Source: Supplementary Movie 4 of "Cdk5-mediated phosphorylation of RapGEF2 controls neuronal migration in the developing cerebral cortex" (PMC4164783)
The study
The authors ask what RapGEF2, an exchange factor that activates the small GTPase Rap1, does in newborn pyramidal neurons of the embryonic mouse cerebral cortex. They introduce plasmids by in utero electroporation and examine the neurons in fixed sections and in living slices.

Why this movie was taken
It is the knockdown half of a pair; the matching control movie uses the empty pSUPER vector. Mouse brains were co-electroporated at embryonic day 14 with a short hairpin RNA against RapGEF2 and a GFP plasmid. At day 16 they were cut into 300-µm coronal slices, cultured and imaged by confocal microscopy (40x objective given for the 7 h series). The view is within the intermediate zone. Green is GFP, which fills electroporated cells and shows their bodies and processes; it does not report RapGEF2 level or activity. Single panel, 28 frames, one every 15 min for about 7 h. No clock, labels or scale bar are visible in the first and last frames, and the direction of the brain surface is not marked.

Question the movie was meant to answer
How do the shape, processes and position of neurons with reduced RapGEF2 behave over several hours?

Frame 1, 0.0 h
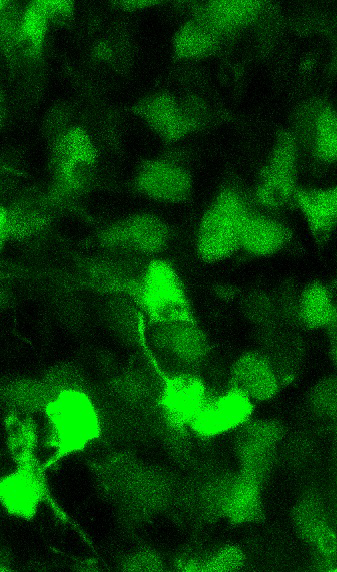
These cells are newborn pyramidal neurons, two days after electroporation, crowded in the intermediate zone of the embryonic cortex. Neurons normally arrive here from the ventricular zone, become multipolar, and put out and withdraw several short neurites while their bodies drift slowly. Each then stabilises one neurite as a leading process, becomes bipolar and climbs along radial glia toward the cortical plate. In other work, Rap1 supports this switch, partly by maintaining N-cadherin at the neuron's surface. Here the hairpin should lower RapGEF2 and so probably weaken Rap1 activation; the movie probes whether the neurons can still remodel, polarise and move.

At the start, most somata are rounded, angular or wedge-shaped, and few show a clear process. One bright neuron extends a single thin, curved neurite about two cell lengths past its neighbours, and thin processes run near a bright pair of cells, though their owner is uncertain where they meet. The neurons form no obvious array of parallel spindles, which fits a largely unpolarised population. Still, one optical plane can miss neurites, and multipolar cells are normal in this zone, so this frame alone cannot show a knockdown defect. Brightness probably reflects plasmid dose and depth, not RapGEF2 level.

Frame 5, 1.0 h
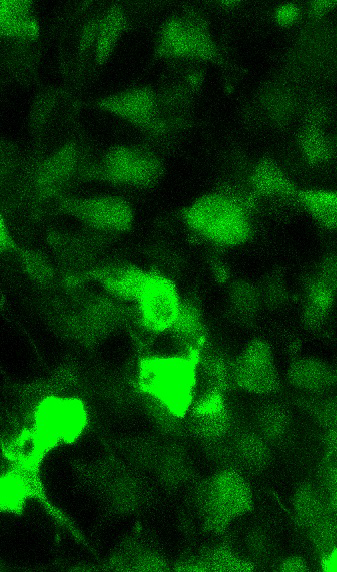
The neurons are actively remodelling their edges without settling on one axis, so reduced RapGEF2 has not frozen neurite dynamics. The bright central neuron shows this best. Its long curved neurite appears forked within 15 minutes and is mostly lost from view by half an hour. Short processes then emerge from one flank, and by 1 h these have given way to a stubby one at the opposite corner. Its soma, meanwhile, becomes angular but shifts by less than a cell width. Such turnover probably reflects local actin assembly and microtubule withdrawal, with no neurite stabilised as leader, although neurites leaving the optical plane could mimic part of it.

Not every process is short-lived: the long one from the bright pair persists all hour, while the link between their somata broadens. Several dimmer neurons shift together by about half a soma, which may be tissue drift rather than migration. Control multipolar neurons also behave this way, so a defect is not yet shown.

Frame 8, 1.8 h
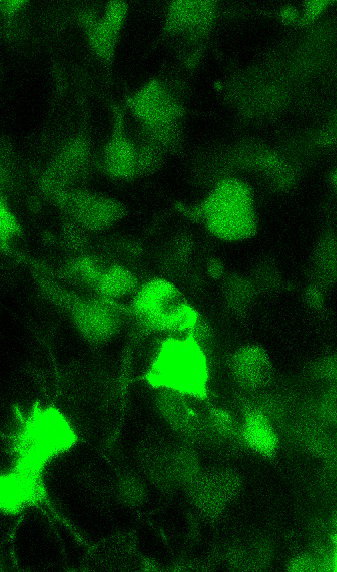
The neurons keep testing new directions, and none of the processes started in this interval is consolidated. The bright central neuron loses its corner stub by 1.2 h and extends a tapered neurite from one flank, about a soma long. By 1.5 h that neurite has thinned while another emerges from the opposite side and thin strands bridge to the neighbour above. By 1.8 h the first is a short thread and the second has largely gone. Its soma shifts by less than its own width, so protrusion is not yet being turned into sustained travel.

The neuron farther above broadens toward one side by 1.5 h, then rounds up with only a thin, beaded process left, as if cytoplasm had been pulled back. In the bright pair, short spikes, probably actin-rich filopodia, sprout from the upper soma, while the long process from the lower cell persists and a second becomes visible beside it.

Neurite initiation therefore survives the knockdown. Weak Rap1-dependent adhesion might limit stabilisation, but normal multipolar neurons also cycle like this.

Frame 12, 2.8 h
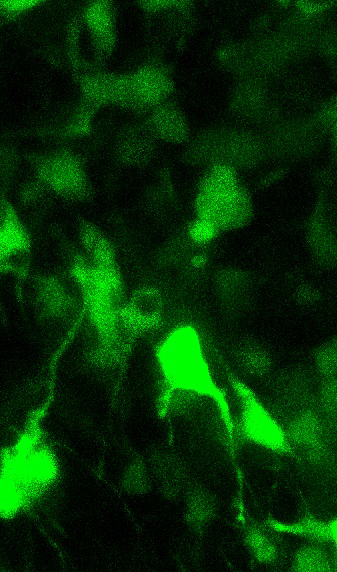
The neurons now hold some neurites longer, so low RapGEF2 does not prevent temporary stabilisation. The bright central neuron launches a process from one corner that already spans nearly two soma lengths at 2.0 h; its base thickens, and by 2.5 h it reaches about two and a half, a length it keeps at 2.8 h. A sister neurite appears beside it by 2.2 h, ends bluntly at 2.5 h, probably as a small growth cone, then dwindles to a stub and thread. Microtubules may be reinforcing one neurite while the other retracts. The soma narrows but barely advances, so extension is still uncoupled from nuclear movement.

In the bright pair, the upper cell's spikes give way to one beaded process that thickens and grows past two soma lengths by 2.8 h, while its soma shifts the opposite way. The central neuron's smaller neighbour becomes spindle-shaped and stays so from 2.2 h. Polarised shapes can therefore form here, perhaps because knockdown is partial or varies between cells; whether they last or drive migration remains open. The neuron just above the central cell dims to a faint shell around a dark round space, probably as it leaves the optical plane.

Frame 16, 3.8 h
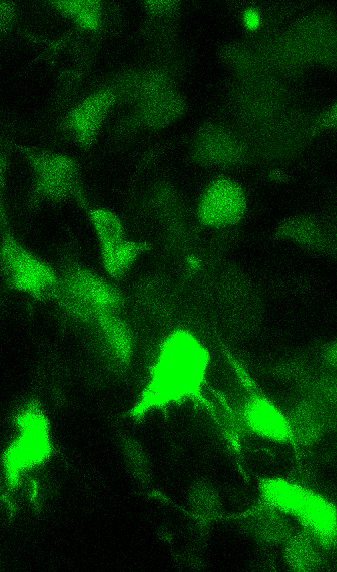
The neurons dismantle their longest neurites, so the stabilisation seen earlier was temporary. The central neuron's process keeps its length to 3.0 h, then its outer part thins to slender, beaded strands by 3.8 h. A second strand from its shaft meets the neuron below at 3.2 h, so its owner is uncertain. Meanwhile its base sprouts short, probably actin-rich spikes, and the opposite corner swells into a broad, tapered process. Dominance has probably passed between neurites while the soma barely moved.

In the bright pair, the long process still reaches about two soma lengths at 3.2 h on a thick base, is only a faint strand at 3.5 h and is gone by 3.8 h. The spindle-shaped neighbour stays bipolar; its process is longest at 3.5 h, then its outer part fades, and its soma stays nearly still.

Movement is not abolished, however: the neuron below swells where its processes branch at 3.5 h, and its bulk fills that place by 3.8 h, probably by somal translocation, since the spindle neighbour does not shift with it. A similar swelling precedes nuclear advance in locomoting cortical neurons (PMC5532600). This cell also shows a thin side neurite over two soma lengths long at 3.5 h, shorter by 3.8 h. Unstable polarity fits weak Rap1 signalling, but this movie alone cannot show that it is abnormal.

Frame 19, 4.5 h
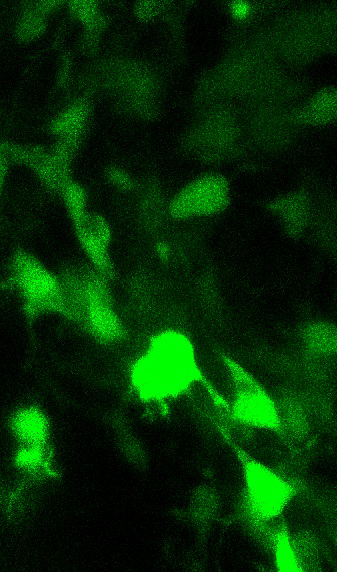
The neurons switch polarity again, and in different directions at once, which suggests each cell's own cytoskeleton drives the change rather than a shared cue. The central neuron loses its newly dominant process: the broad corner becomes blunt and ruffled at 4.0 h and is a rounded flank with short fringes by 4.5 h. Its opposite side then thickens a tapered neurite, so that dominance lasted under an hour and brought little net movement.

The lower neuron instead grows a thick process toward the central cell by 4.0 h. It thins but persists while the soma becomes wedge-shaped and its rear edge is drawn forward by nearly a soma length between 3.8 and 4.5 h. Its front moves much less, as if the back of a translocating cell were catching up; its side neurite fades to a stub. The process follows the track of the distal strands I assigned to the central neuron at 3.8 h, so some may have been this cell's.

The spindle neighbour's trailing process hooks at 4.2 h and has gone by 4.5 h. Only the base of its leading process stays clearly in view, and that base widens. Cytoplasm may be entering it, a swelling that precedes nuclear advance in other migrating neurons, but its soma barely follows.

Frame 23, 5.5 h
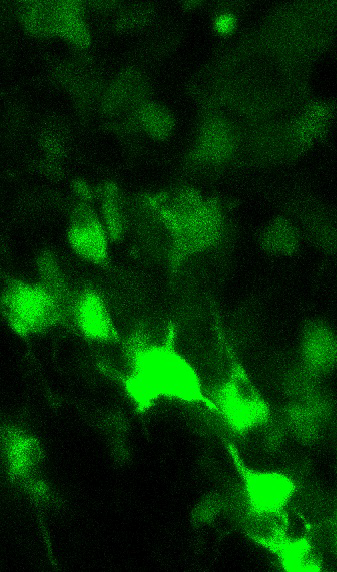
The neurons return to multipolar shapes rather than building on the leading processes seen earlier. The central cell arches by 4.8 h, pushing out a spiky lobe that sharpens into a downward process by 5.0 h and is blunt again by 5.2 h. A thin strand then runs from the lobe past the oval neuron alongside toward the dim cell beyond, so either cell could own it; only a short piece remains by 5.5 h, as another spike lengthens from the upper flank. Its older tapered neurite thins, then regains a broad base. Growth and withdrawal probably still compete at several sites, so the soma remains near its starting place.

The spindle neighbour weakens my cytoplasm-inflow idea: its process base hollows into strands around a dark gap while the thin tip lengthens, and the nucleus-bearing bulk hardly follows. The lower neuron also rounds up, its process shortening without further translocation. Below it, the next cell forms loops around dark spaces, perhaps enclosing unlabelled neighbours. At the side, only one soma of the bright pair is still in view and it is dimming, yet a long, thin process reappears there, so outgrowth itself remains intact.

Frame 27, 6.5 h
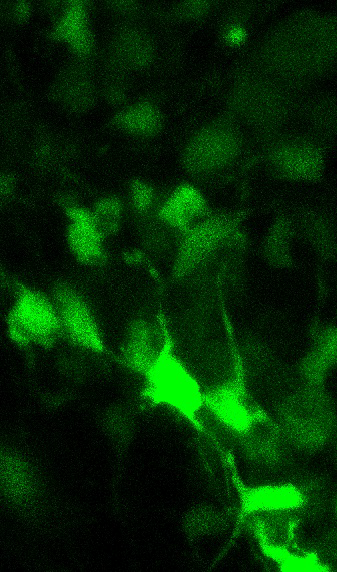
The central neuron moves from a multipolar to a nearly bipolar shape, so low RapGEF2 has not abolished the ability to form an axis, though the axis is minutes old. Its upper spike extends to a beaded tip by 5.8 h and is largely lost by 6.2 h, while its side lobe and flank neurites withdraw. A neurite opposite reaches toward the lower neuron. By 6.5 h a thick-based upper process has regrown, probably as actin and microtubules concentrate at two poles, but the soma has barely moved.

The spindle neighbour holds one straight process throughout. Its hollow base closes into a solid shaft, so the gap did not signal collapse, yet the nucleus-bearing bulk still hardly advances. The lower neuron flattens into a block with processes up and down from one end; some parallel strands may belong to the central cell.

The oval neuron tapers toward the central cell, then overlaps a dimmer one, making its later identity uncertain. Above, small round bodies lie beside a dim, lobed cell from 5.8 h, before the upper process regrows and points its beaded tip toward them; they could be cell fragments or a beaded neurite cut by the optical plane. At the side, a soma and its long process fade together, probably by leaving focus rather than retracting.

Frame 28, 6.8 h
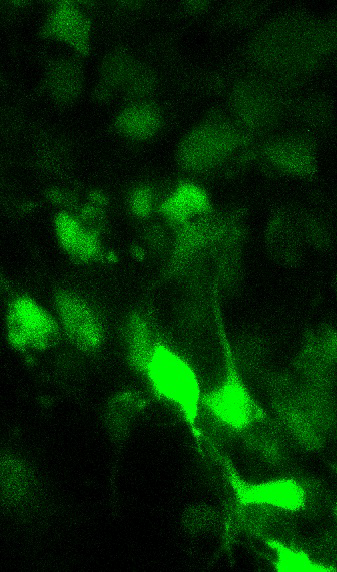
The central neuron drops its upper pole within 15 minutes, so its bipolar axis was as short-lived as its earlier ones. The upper process is gone. Round bodies still lie beyond its old course, but similar ones were there before it regrew, so they need not be its remnants. The flank spikes are absorbed too, leaving a smooth oval soma with one short, tapering process below. Losing its microtubule or actin support probably let the upper process retract, though a focal shift could hide part of it. The soma stays almost in place.

Withdrawal is wider than this cell: the dim neuron that tapered toward it rounds up, and the lowest cell loses its looped extensions. The spindle neighbour keeps its long process on a broader base, so its direction has lasted for hours, although the outer process was not in view throughout, and its soma has gone only about one width.

Over nearly 7 h, these knockdown neurons make neurites readily but seldom turn them into sustained travel. The neuron in the matching control movie also switches processes at first, but ends bipolar and about two soma lengths from its start. That contrast fits weak Rap1-dependent polarity or adhesion after RapGEF2 loss, though it compares very few cells.

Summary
Newborn cortical neurons normally pass through a multipolar stage before microtubules and adhesion stabilise a leading process that the nucleus can follow. Rap1, which RapGEF2 activates, supports this switch in other work (PMC4231986). Here the neurons, presumably with reduced RapGEF2, began mostly rounded or angular at 0 h. Up to 1.8 h the bright central neuron started and lost several short neurites. Between 2.0 and 3.0 h it held a process up to about two and a half soma lengths, then thinned it by 3.8 h while another corner became dominant, itself lost by 4.5 h. It was multipolar at 5.5 h, nearly bipolar at 6.5 h, and by 6.8 h a smooth oval with one short process, close to its starting place. The spindle neighbour kept an elongated shape from about 2.2 h but shifted only about one soma width. A lower neuron swelled at 3.5 h, moved its soma into the area by 3.8 h and drew in its rear by 4.5 h, then mostly changed shape. Neurite initiation and retraction thus continued, while lasting polarity and sustained travel were uncommon.

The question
The movie answers this partly. It describes behaviour clearly for a few bright neurons: they extend, branch and withdraw processes for hours, switch dominant neurites, and move their somata little. The central neuron at 1.8, 3.8, 5.5 and 6.8 h shows repeated reshaping without net advance; the lower neuron's arrival by 3.8 h shows that movement is not abolished. The matching control neuron also extends and withdraws processes at first, but has a dominant process by 2.0 h, ends bipolar, and carries its soma about two soma lengths. In the longer pair of movies, control cells spread through the cortical plate as parallel bipolar neurons, while the knockdown population stays banded below with few cells beyond. Elsewhere, Rapgef2 deletion raised the multipolar fraction of labelled neurons from about 12% to 52% at E18.5, with later recovery (PMC4917737). Together this supports impaired multipolar-to-bipolar progression. With so few cells here, no measured knockdown and no rescue, the movie alone cannot assign each cell's behaviour to RapGEF2 loss. Dim cells drift and leave focus, so they add little.

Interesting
First, the spindle neighbour keeps one direction from 2.8 to 6.8 h while its soma advances little. Its process is long at 3.5 h, only its base is clear from about 4.0 to 5.2 h, and it is long again from 6.0 h. Stable direction may be separable from nuclear movement, perhaps through weak adhesion or weak centrosome–nucleus coupling. I am fairly sure of the behaviour, not the cause, nor whether the outer process retracted or left focus. Centrosome and nuclear markers, with N-cadherin or active Rap1 rescue, would test it.

Second, the central neuron's dominant neurite shifts between corners within about an hour, at 3.0 to 4.5 h. The control neuron also changes its dominant process between 1.2 and 2.0 h, so switching itself is normal; what differs is that the control's choice then lasts. Neurites may compete for microtubules or polarity factors. I am confident of the switching and unsure of the mechanism. Imaging EB3 and F-actin in both conditions would show whether reinforcement moves first.

Third, small round GFP-filled bodies lie near dim neurons: an isolated one from 3.2 to 6.5 h and several beside a lobed cell from 5.8 h. They could be dying-cell fragments, or rounded processes cut by the optical plane. The control movie has similar small bodies, so they are probably not a knockdown effect. My confidence is low. Full z-stacks with a live caspase reporter would distinguish these.

